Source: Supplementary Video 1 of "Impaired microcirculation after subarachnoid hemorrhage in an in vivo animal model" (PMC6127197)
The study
The authors use a rat SAH model (autologous blood injected into the cisterna magna) and also apply cerebrospinal fluid (CSF) from SAH rats or SAH patients to the exposed cortex of naïve rats, observing the surface vessels.

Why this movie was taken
It records the cortical surface of a living, anaesthetised naïve rat through a 5 × 5 mm craniotomy with the dura removed, under a monochrome capillary videomicroscope. No fluorescent marker is described. Single panel with printed labels: "control" at the start, "SAH 24h csf 120 min" at the end. The caption says the CSF is human; "SAH 24h" fits the paper's rat CSF (taken 24 h after SAH) better, so the donor is unsure. Recordings ran for 2 h after CSF was applied, with analysis at 1, 5, 30 and 120 min; playback is probably edited. Quoted resolution 0.91 µm/pixel; this file may be rescaled. The two frames seen do not label arterioles or venules.

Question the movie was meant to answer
Does CSF from an SAH donor change the brain surface vessels of a normal rat, and if so which vessels and when?

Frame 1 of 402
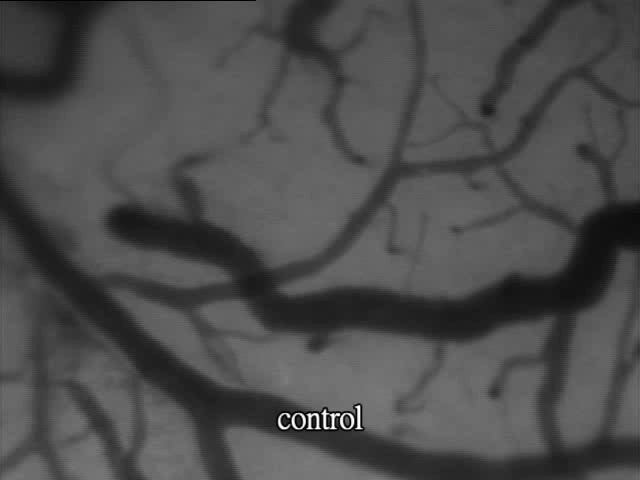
This is the pial circulation of a living rat: arterioles spread over the cortex and send penetrating branches into it, while venules collect the returning blood. The contrast is haemoglobin absorption, so each dark band is essentially the blood column, with the vessel wall scarcely visible. Deoxygenated blood can look darker, but here darkness simply rises with the width of the column, so it does not tell artery from vein. The winding course and short tributaries make the broad trunk probably a vein; the slender, forking vessel that crosses it is probably an arteriole. The long diagonal trunk is harder to assign. Several small branches end in dark spots, probably where penetrating arterioles dive or ascending venules surface, seen end-on.

Arterioles set much of the resistance to cortical flow through smooth muscle tone, balanced by endothelial nitric oxide, astrocytes, nerves and pressure. Venules have little muscle and respond more passively. Bathing this normal cortex in CSF from an SAH donor asks whether soluble factors, without a bleed or raised intracranial pressure in the recipient, can disturb that balance. Blood-breakdown products and endothelin are known candidates.

At control baseline, the vessels are open and filled, with continuous columns, mostly smooth margins and no beaded constrictions, consistent with resting tone. One still cannot show flow speed or direction.

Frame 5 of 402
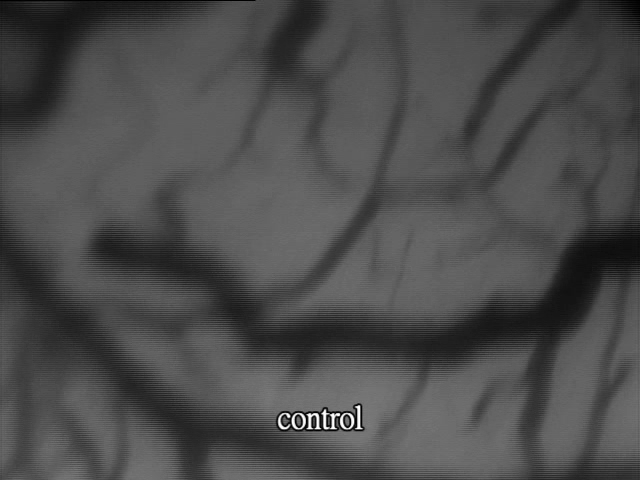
The whole cortical surface moves relative to the lens in this interval, and no vessel shows a convincing change in tone. The putative arteriole, the winding vein and their branches all shift together by about the same amount, keeping their branch points and crossing in register. A vasomotor response would instead narrow or widen particular segments. With the dura removed, the brain surface is freer to rise and fall as breathing and the arterial pulse change intracranial blood volume, so this is probably such a movement, although a nudge of the animal or camera would look the same.

The arteriole's side branch and several small vessels seem to fade, but motion smears them: segments lying along the direction of travel stay crisp while those across it blur. This is therefore not constriction or lost perfusion. The preparation is still labelled control, and calibre is best compared when the cortex is still.

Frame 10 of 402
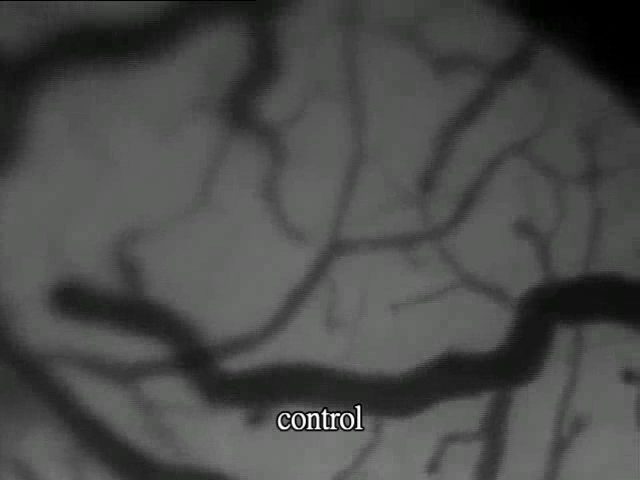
The pial vessels are still at control tone, and the cortex is slowing toward the far end of a large displacement. The winding vein, the putative arteriole and their branches all slide the same way, quickly at first and then more slowly, and have not yet swung back. The dark margin entering beside them, probably the craniotomy edge, appears with this displacement, so the skull is probably moving along with the brain. That argues against brain pulsation alone, but breathing that rocks the whole head would look the same as a nudge of the animal or camera.

As motion slows, the arteriole's side branch and its fine daughters return as continuous blood columns, confirming that they had only blurred. The small branch ending in a round dark spot appears to join the vein at its bend, so it is probably an ascending venule draining the cortex below. Neither the vein nor the arteriole shows segmental narrowing, so this steadier view is a better baseline for judging the CSF response.

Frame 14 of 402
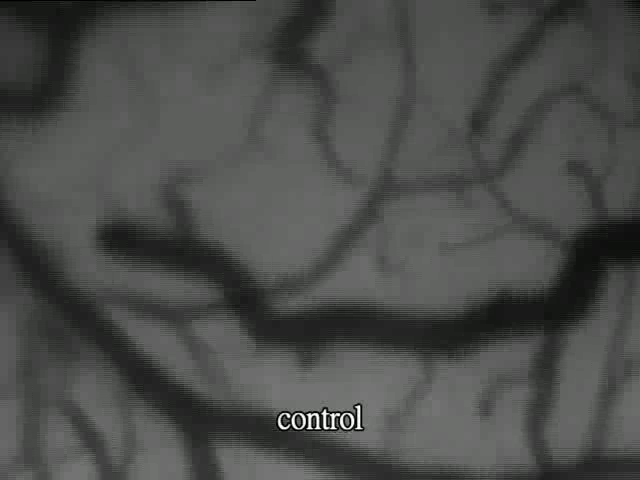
The pial vessels stay at control tone while the cortex swings back: it pauses at the far end of its displacement, then retraces the same path almost to where it began. The vein, the putative arteriole and their branches all return together. An out-and-back movement fits a breath rocking the head better than repositioning of the animal or camera. The arteriole's brief paleness and the fuzzy vein margins come and go with the fast phase, so they are not evidence of constriction.

The return brings more of the long diagonal trunk into view. The arteriole appears to continue beneath or over the vein and run toward this trunk, perhaps joining it, while another branch leaves the trunk further along. If that junction is real, the trunk could be the parent artery feeding this patch, or a vein that the smaller vessel merely reaches or crosses; its darkness for its width is no different from the winding vein's. The direction of blood flow, which this view does not resolve, would settle it.

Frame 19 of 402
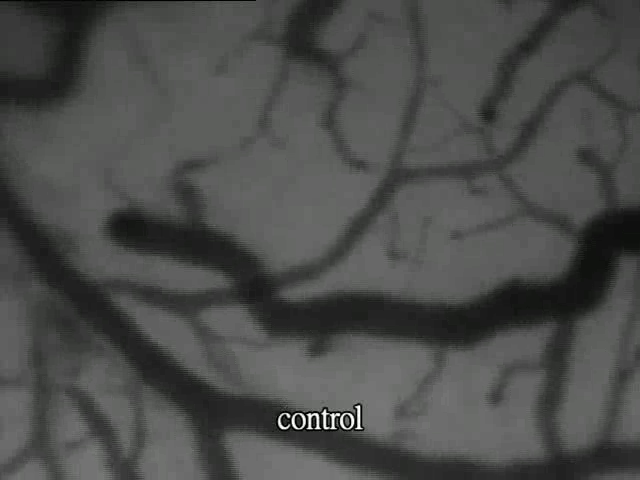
The pial vessels hold their control tone, and the cortex now nearly stops moving, giving the clearest baseline so far. After a short shift, the vein, putative arteriole and diagonal trunk keep almost the same positions, with steady calibre and no segmental narrowing. Fine branches that seemed faint sharpen back into continuous columns, so they were filled with blood all along.

The winding vein starts at a blunt, dark, rounded end, and several short side branches also end in dark spots. These are probably ascending venules turning up from the cortex, where light crosses a longer column of blood. The arteriole keeps its course on both sides of the vein, and the crossing is darker than either vessel, as expected if two separate blood columns overlap without joining. Beyond it, the arteriole reaches the diagonal trunk and is widest there, becoming slightly narrower toward its fork. That taper is what a branch given off by a parent artery would show, but a venule draining into a vein would taper the same way, so the trunk's identity stays open. Its nearby side branch fades into soft focus, probably as it dips into the cortex.

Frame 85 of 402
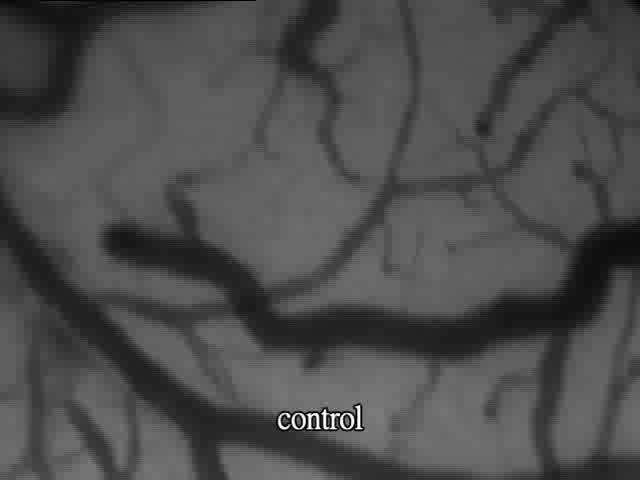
The pial vessels keep their control tone across many cycles of movement. At matched points in the cycle, the winding vein, the putative arteriole and the diagonal trunk have about the same calibre as before, with continuous columns and no segmental narrowing.

The cortex repeatedly moves away and returns along the same path. It lingers near one position, makes a quick excursion, then returns in a blur, a rhythm that resembles breathing. At ordinary video rates of 25 to 30 frames per second, one cycle of 17 to 18 frames is about 1.4 to 1.7 per second, close to the 0.9 to 1.5 per second quoted for rat breathing and far below the 5 to 8 per second of its heartbeat (PMC6230988). The dark margin, probably the craniotomy edge, enters and leaves with the vessels, so breathing is probably rocking the whole head, although some brain pulsation may contribute.

The fine branches fade during the excursion but return in the same places, so they remain blood-filled. CSF effects should therefore be judged in the quiet phase.

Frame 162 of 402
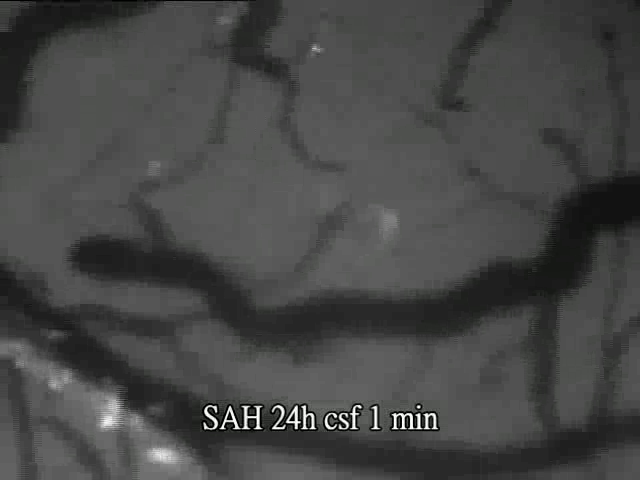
Within about a minute of SAH-donor CSF reaching the cortex, the forking vessel has lost most of its visible blood column, probably because its smooth muscle has contracted strongly. The long limb above the fork, the side branch and its fine daughters have vanished. A faint, thinner stub remains from the winding vein up to about the old fork, its column roughly a fifth narrower than at control, while the segment toward the diagonal trunk stays filled.

The winding vein keeps about its former calibre, and thin venules joining it remain visible, including a fine one that runs to its bend across the place where the side branch lay. The fluid film lowers contrast and adds glare, but cannot by itself explain such selective loss. Narrowing of a column that still holds blood favours contraction over a plug. This supports the vessel's arteriolar identity; the trunk keeps its column, though glare prevents a fair calibre comparison.

Such speed suits contractile factors such as endothelin, or haemoglobin removing nitric oxide, better than slow inflammation or wall remodelling. In mouse skin, CSF from SAH patients fully closed some arteriolar segments, though mean constriction was significant only with CSF from days 4 and 6 (PMC3305442). Clotting or a response to the application itself remains possible: the recording cuts directly from unchanged control, with no healthy-CSF comparison.

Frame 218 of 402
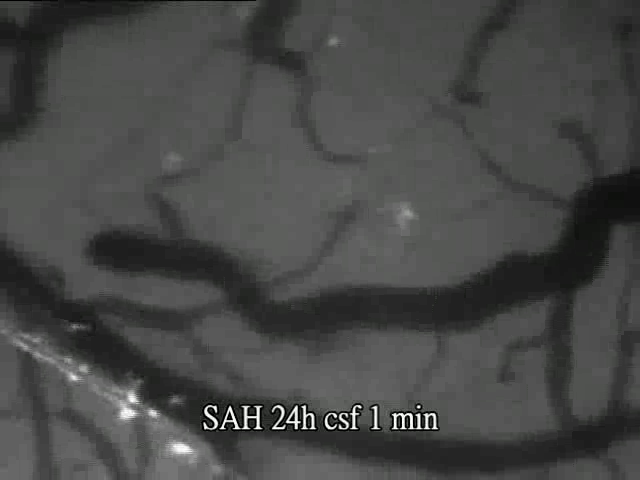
The arteriole's constriction persists through many breathing cycles, with no sign of relaxing or spreading. In the quiet phase, venules and twigs thinner than the lost limb now resolve crisply, including the small hooked vessel beside the vein. The limb's missing blood column is therefore not explained by blur or the fluid film; at most a barely visible thread may remain.

The stub is better resolved: it runs as a thin, continuous column from the vein, keeps its reduced width from cycle to cycle, and ends fairly abruptly at about the old fork. The segment toward the diagonal trunk and a fine branch from it stay filled, so the response is patchy. Local differences in smooth muscle sensitivity or CSF exposure could produce this pattern, but so could a plug. The winding vein shows no clear calibre change; the trunk is partly hidden by glare.

Sustained smooth muscle contraction remains the likelier explanation. The label still reads 1 min, so this says little about how long it lasts, and blood flow is not resolved.

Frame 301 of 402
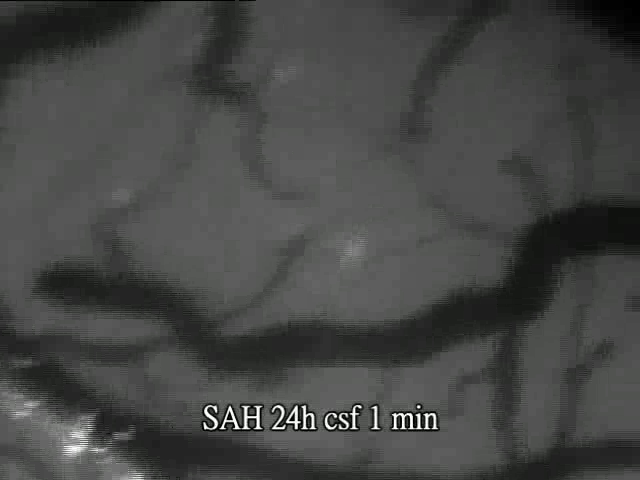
The arteriole stays constricted, and the cortex simply goes through several more breathing cycles. Just before this frame, in the quiet phase, the long limb and side branch still lack a visible blood column, while the stub beside the winding vein and the segment toward the diagonal trunk remain filled. The current frame catches the cortex well into its next excursion: fine venules lying across the movement blur, but the stub, which lies nearly along it, stays distinct. This is not a new loss of blood.

The winding vein and its tributaries keep their calibre, and in the last quiet phase the fine venule running to the vein's bend is a continuous column. Narrowing one arteriole need not visibly shrink this vein, because it probably drains a wider area and pial arterioles are known to be linked by collaterals (PMC7067739), so local flow could still have fallen.

If playback is near real time, these few breaths span only seconds. The lack of reopening fits sustained smooth muscle contraction, but a plug would look the same, and slow vasomotion could be missed.

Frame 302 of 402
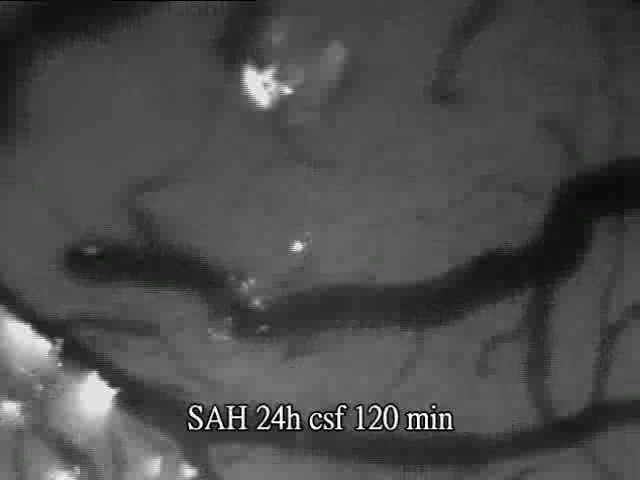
The arteriole is still shut two hours after CSF application, and the loss has spread. The stub beside the winding vein no longer shows a blood column, even in clear cortex beyond the glare. Across the vein, the segment toward the diagonal trunk remains as a shorter remnant that ends before the crossing, where small reflections hide part of its course. The long limb and side branch have not reopened.

A fine venule has changed too: the one that ran to the vein's bend and was a continuous column at 1 min has lost its upper part, leaving only thin, broken traces near the vein. Less blood may reach it from the closed arteriole, or it may itself be plugged or squeezed. The winding vein and other tributaries remain filled, including the hooked venules, so this is not a general collapse of cortical circulation. The vein shows no clear narrowing, while glare along the trunk still prevents a fair comparison.

Such duration suits sustained smooth muscle contraction, perhaps from endothelin or continued nitric oxide loss. Clotting of stagnant blood could contribute and remains unresolved. The recording jumps from 1 to 120 min, so relaxation and renewed constriction between them cannot be excluded; nor, without a healthy-CSF control, can effects of prolonged exposure.

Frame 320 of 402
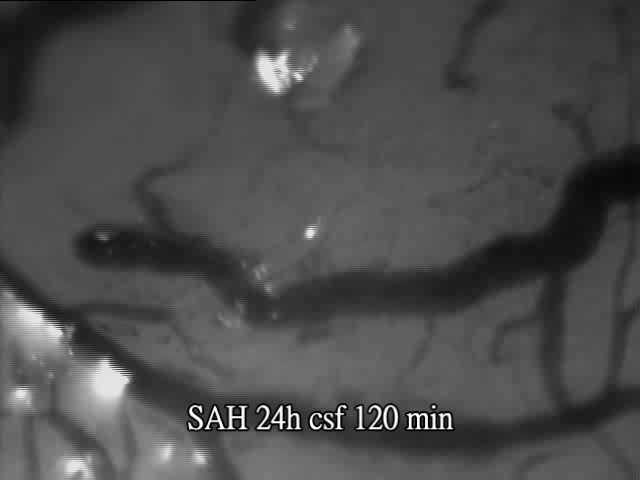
The arteriole stays closed at two hours while the rat goes on breathing: the cortex drifts out a little, returns quickly and then rests, and no vessel changes calibre along the way. The excursion is smaller than at 1 min. As the picture recovers from the cut, the hooked venule and other slender tributaries sharpen into continuous columns, yet the long limb and its side branch do not reappear, so poor resolution does not explain their absence. The fine venule to the vein's bend also stays lost: what sharpens there is a thin, beaded trace that ends short of the vein, with its upper course missing.

The surviving segment from the diagonal trunk shows a fairly blunt end, and a fine daughter continues from about that point. Its column is slightly narrower than at 1 min. Blood probably still reaches this daughter while the main path toward the vein is shut. A contracted segment or a plug just beyond a branch could each give this pattern, though narrowing of the filled part favours contraction.

A faint smudge lies beside the vein near the old stub. It is too diffuse to call a reopened column and could be residual blood, a deeper vessel or slight leakage. The vein stays filled, without segmental narrowing.

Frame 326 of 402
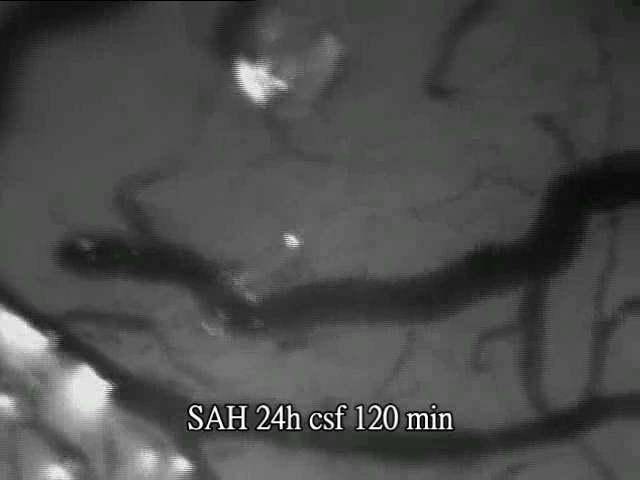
The arteriole remains closed, and this interval shows only the next breathing excursion: the cortex lingers, slides out with increasing speed, then pauses near the far end, carrying every vessel with it. The remnant from the diagonal trunk keeps its width and blunt end throughout. Its fine daughter softens as the motion builds but stays traceable, so the blood it contains has not visibly drained away. The long limb and side branch remain absent both at rest and in motion, and the vein and its hooked tributary keep their calibre.

The smudge near the old stub travels with the vein, and a similar faint patch on the vein's other side does too. They therefore probably belong to the tissue rather than to reflections on the fluid film. Residual blood, a deeper vessel or slight leakage all remain possible. Breathing shifts the tissue without visibly reopening the arteriole, which fits either sustained contraction or a plug.

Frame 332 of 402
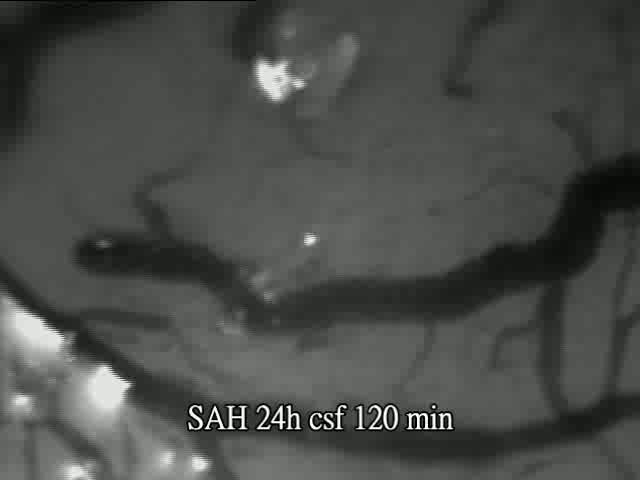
The arteriole stays closed while the rat completes another probable breathing excursion. The cortex hovers near the far end of its path, drifts only slightly, then swings back quickly in a blur and is fairly sharp again by this frame. On both sides of that swing, the remnant from the diagonal trunk has the same width and blunt end, with its fine daughter continuing beyond it. The long limb and side branch still show no blood column, so the block appears to sit at a fixed point along the vessel wall and is not opened or shifted by one breath.

The winding vein, its rounded end and the hooked tributary return at unchanged calibre. A very fine twig above the vein is fainter than before, but the picture is still recovering from the fast movement, so this is not evidence of lost perfusion. The smudges beside the vein again travel with the tissue. Nothing here separates sustained contraction from a plug.

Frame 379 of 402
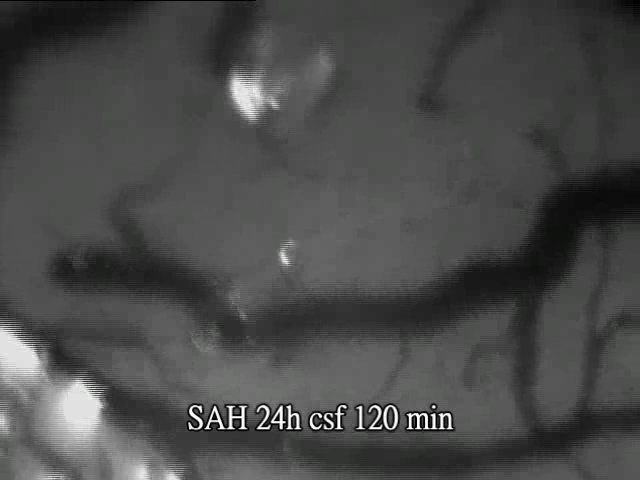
The arteriole remains closed after further probable breathing cycles at two hours. In the rest phase the cortex is nearly still and very sharp, yet the long limb and side branch show no blood column; the cortex then slides away, pauses, and moves a little further, and the current frame catches it blurred at the far end.

At rest, the remnant from the diagonal trunk has the same width and blunt end, with its fine daughter continuing. Thin dark streaks resolve around it that did not show there at 1 min; they could be red cells held in tiny vessels, small leaks or specks on the surface. Their sharpness means the remnant's end is a real boundary in the visible blood. The remnant's paleness now is motion blur, not emptying. The faint twig above the vein had returned at rest, but only as the thin, broken trace of the venule that once reached the bend. The vein holds its calibre.

The patches beside the vein glint and change shape as the cortex moves, so I now think they are at least partly reflections from wet tissue, weakening the suggestion of leakage. Sustained contraction remains likelier, but a plug is not excluded.

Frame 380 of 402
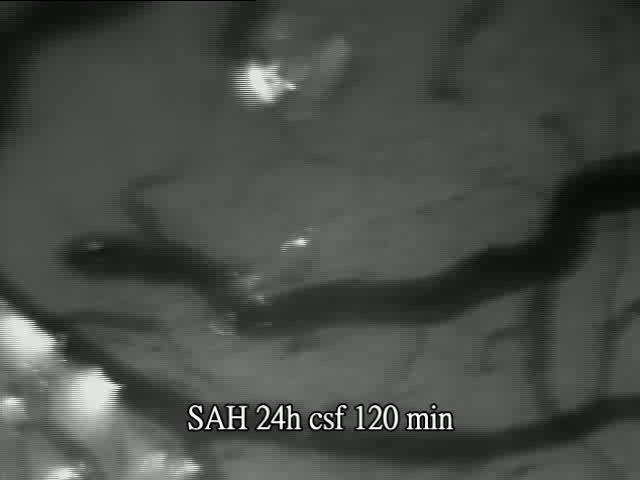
The arteriole stays closed, and this single-frame step shows only the cortex starting its swing back from the far end of a probable breathing excursion, too briefly for a change in vascular tone to be judged. All the vessels shift together, and the remnant from the diagonal trunk darkens and regains its edges as the picture sharpens. This confirms that its paleness a moment ago was blur, not drained blood. It again ends rather bluntly short of the vein, with the fine daughter faintly continuing from about that point, while the long limb and side branch still show no blood column.

The thin, broken trace of the venule above the vein reappears too, no fainter than before. The winding vein and hooked tributary keep their calibre. The patches beside the vein change shape again within one frame, which further favours reflections from wet tissue over leaked blood. Sustained contraction and a plug remain indistinguishable here.

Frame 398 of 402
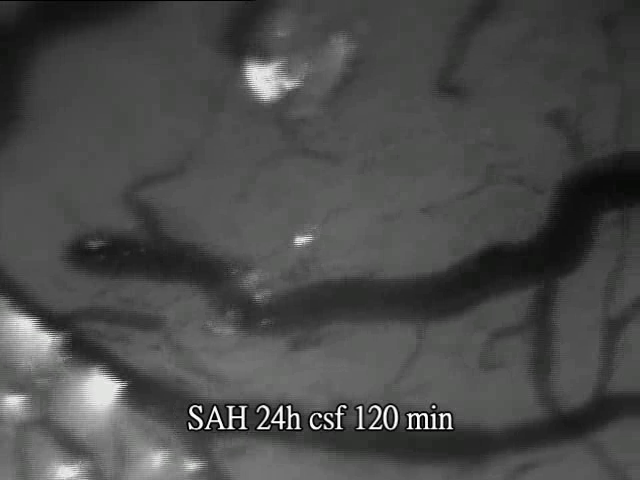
The arteriole stays closed through most of another probable breath: the cortex finishes its return, stays nearly still, then starts outward again. It now passes close to the position it held 18 frames ago, but in the opposite direction, so this is not one full cycle; successive outward strokes at two hours are about 25 frames apart, against 17 to 18 at control. The rat may be breathing more slowly, if playback speed is unchanged. The winding vein, hooked tributary and remnant from the diagonal trunk keep their calibre. During the quiet phase, the remnant's blunt end and fine daughter are clear, and very fine twigs above the vein resolve, yet the long limb and side branch show no blood column.

The glints beside the vein change as before, but a dim patch near the old stub persists beneath them, so my reflection explanation covers only part of it; residual blood or a deeper vessel is possible.

By the end, the visible loss covers the putative arteriole, its branches and one fine venule reduced to broken traces, while the main vein and its other tributaries persist. This favours sustained smooth muscle contraction triggered by the CSF, with poorer filling downstream, but a plug, or an effect of application or exposure, cannot be excluded.

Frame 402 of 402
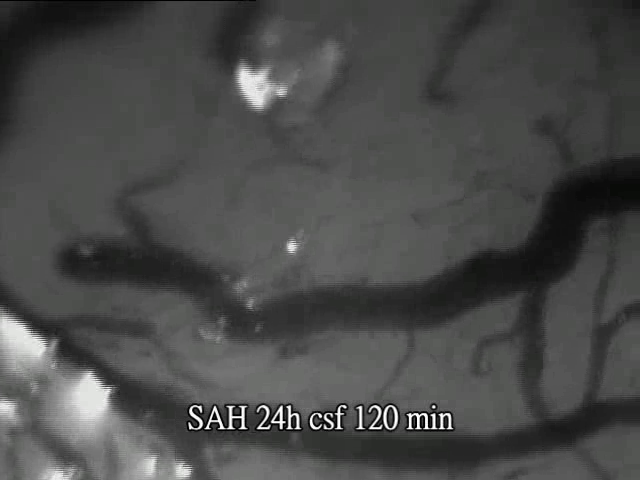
The arteriole is still closed when the recording ends, and these last frames show only the cortex moving outward on its next probable breathing excursion. All the vessels shift together, most in the first step and then by less, as though reaching the pause near the far end. As they slow, the hooked tributary sharpens, and the remnant from the diagonal trunk keeps its width, blunt end and fine daughter. The winding vein also keeps its calibre, while the long limb and side branch show no blood column.

The glints beside the vein break up again, but the dim patch near the old stub moves with the tissue, so it probably lies in or on the cortex. A few frames cannot test for slow relaxation. Sustained smooth muscle contraction remains the likelier cause of the closure; a reopening test with a vasodilator, or visible blood-cell flow, would help separate it from a plug.

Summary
Pial arterioles distribute blood across the cortex and set much of its resistance through smooth muscle tone; thinly muscled venules drain it. Here haemoglobin outlines their blood columns. At control (frames 1–151), the putative arteriole, its side branch and the winding vein were filled, without segmental narrowing. From the first frame labelled 1 min (frame 152), the arteriole's long limb and side branch had lost their visible columns, leaving a stub about a fifth narrower than at control and a filled segment near the diagonal trunk. This persisted through repeated, probably breathing-driven movement to frame 301. At 120 min (frames 302–402), the stub was also gone as a clear column, while a blunt, slightly narrower remnant near the trunk and its fine daughter stayed filled. One fine venule that reached the vein's bend, still continuous at 1 min, was reduced to thin, broken traces. The vein kept its calibre to within about a tenth, and most other venules remained visible. Sustained smooth muscle contraction, perhaps through endothelin or nitric oxide loss, is the likeliest explanation, but neither molecules nor flow were observed.

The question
Partly. After CSF from an SAH donor, a vessel that is probably an arteriole closed or nearly closed by 1 min and remained so at 120 min, while the neighbouring vein kept its approximate calibre; a small venule faded only later. Frames 1 and 19 show the open baseline, frames 162 and 218 the early loss, and frames 332 and 398 its persistence, with other fine venules resolved for comparison. The movie cannot establish that an SAH-specific factor caused this: it shows one field, no healthy-CSF control and no onset. It omits 5 and 30 min, and missing blood columns do not separate contraction from plugging, although narrowing of the still-filled stub favours contraction. Vessel types are inferred, and the CSF's species is unsure.

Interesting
1. The loss is patchy and spreads: at 1 min the filled stub ends near the fork; by 120 min the stub is gone, the remnant ends near a daughter's origin, and a fine venule is broken into traces. Local muscle sensitivity, uneven CSF exposure, poorer filling downstream of the closed arteriole or a plug could explain this. The pattern is fairly certain, its cause is not. Wall, red-cell and platelet imaging, then a vasodilator, would test it.

2. The diagonal trunk stays filled, and an open vessel appears to link it to the winding vein. The arteriole seems to join it and narrows away from it, as from a parent artery, but the open link suits a vein, and darkness for a given width is the same in all these vessels. My confidence in either identity is low; if the trunk is a vein, the closing vessel's own identity would need rechecking. Flow tracing, oxygen saturation and smooth muscle labelling would decide.

3. The movement cycle lengthens from 17–18 frames at control and about 18 at 1 min to about 25 at 120 min, and the excursion shrinks to about a third of its earlier size. Breathing may have slowed, perhaps with deeper anaesthesia, if playback speed is constant; the smaller excursion could be shallower breaths or a steadier head. Confidence is moderate to high for the change, low for its cause. Respiration, blood gases and original timestamps would test it; altered CO2 could also affect arteriolar tone.

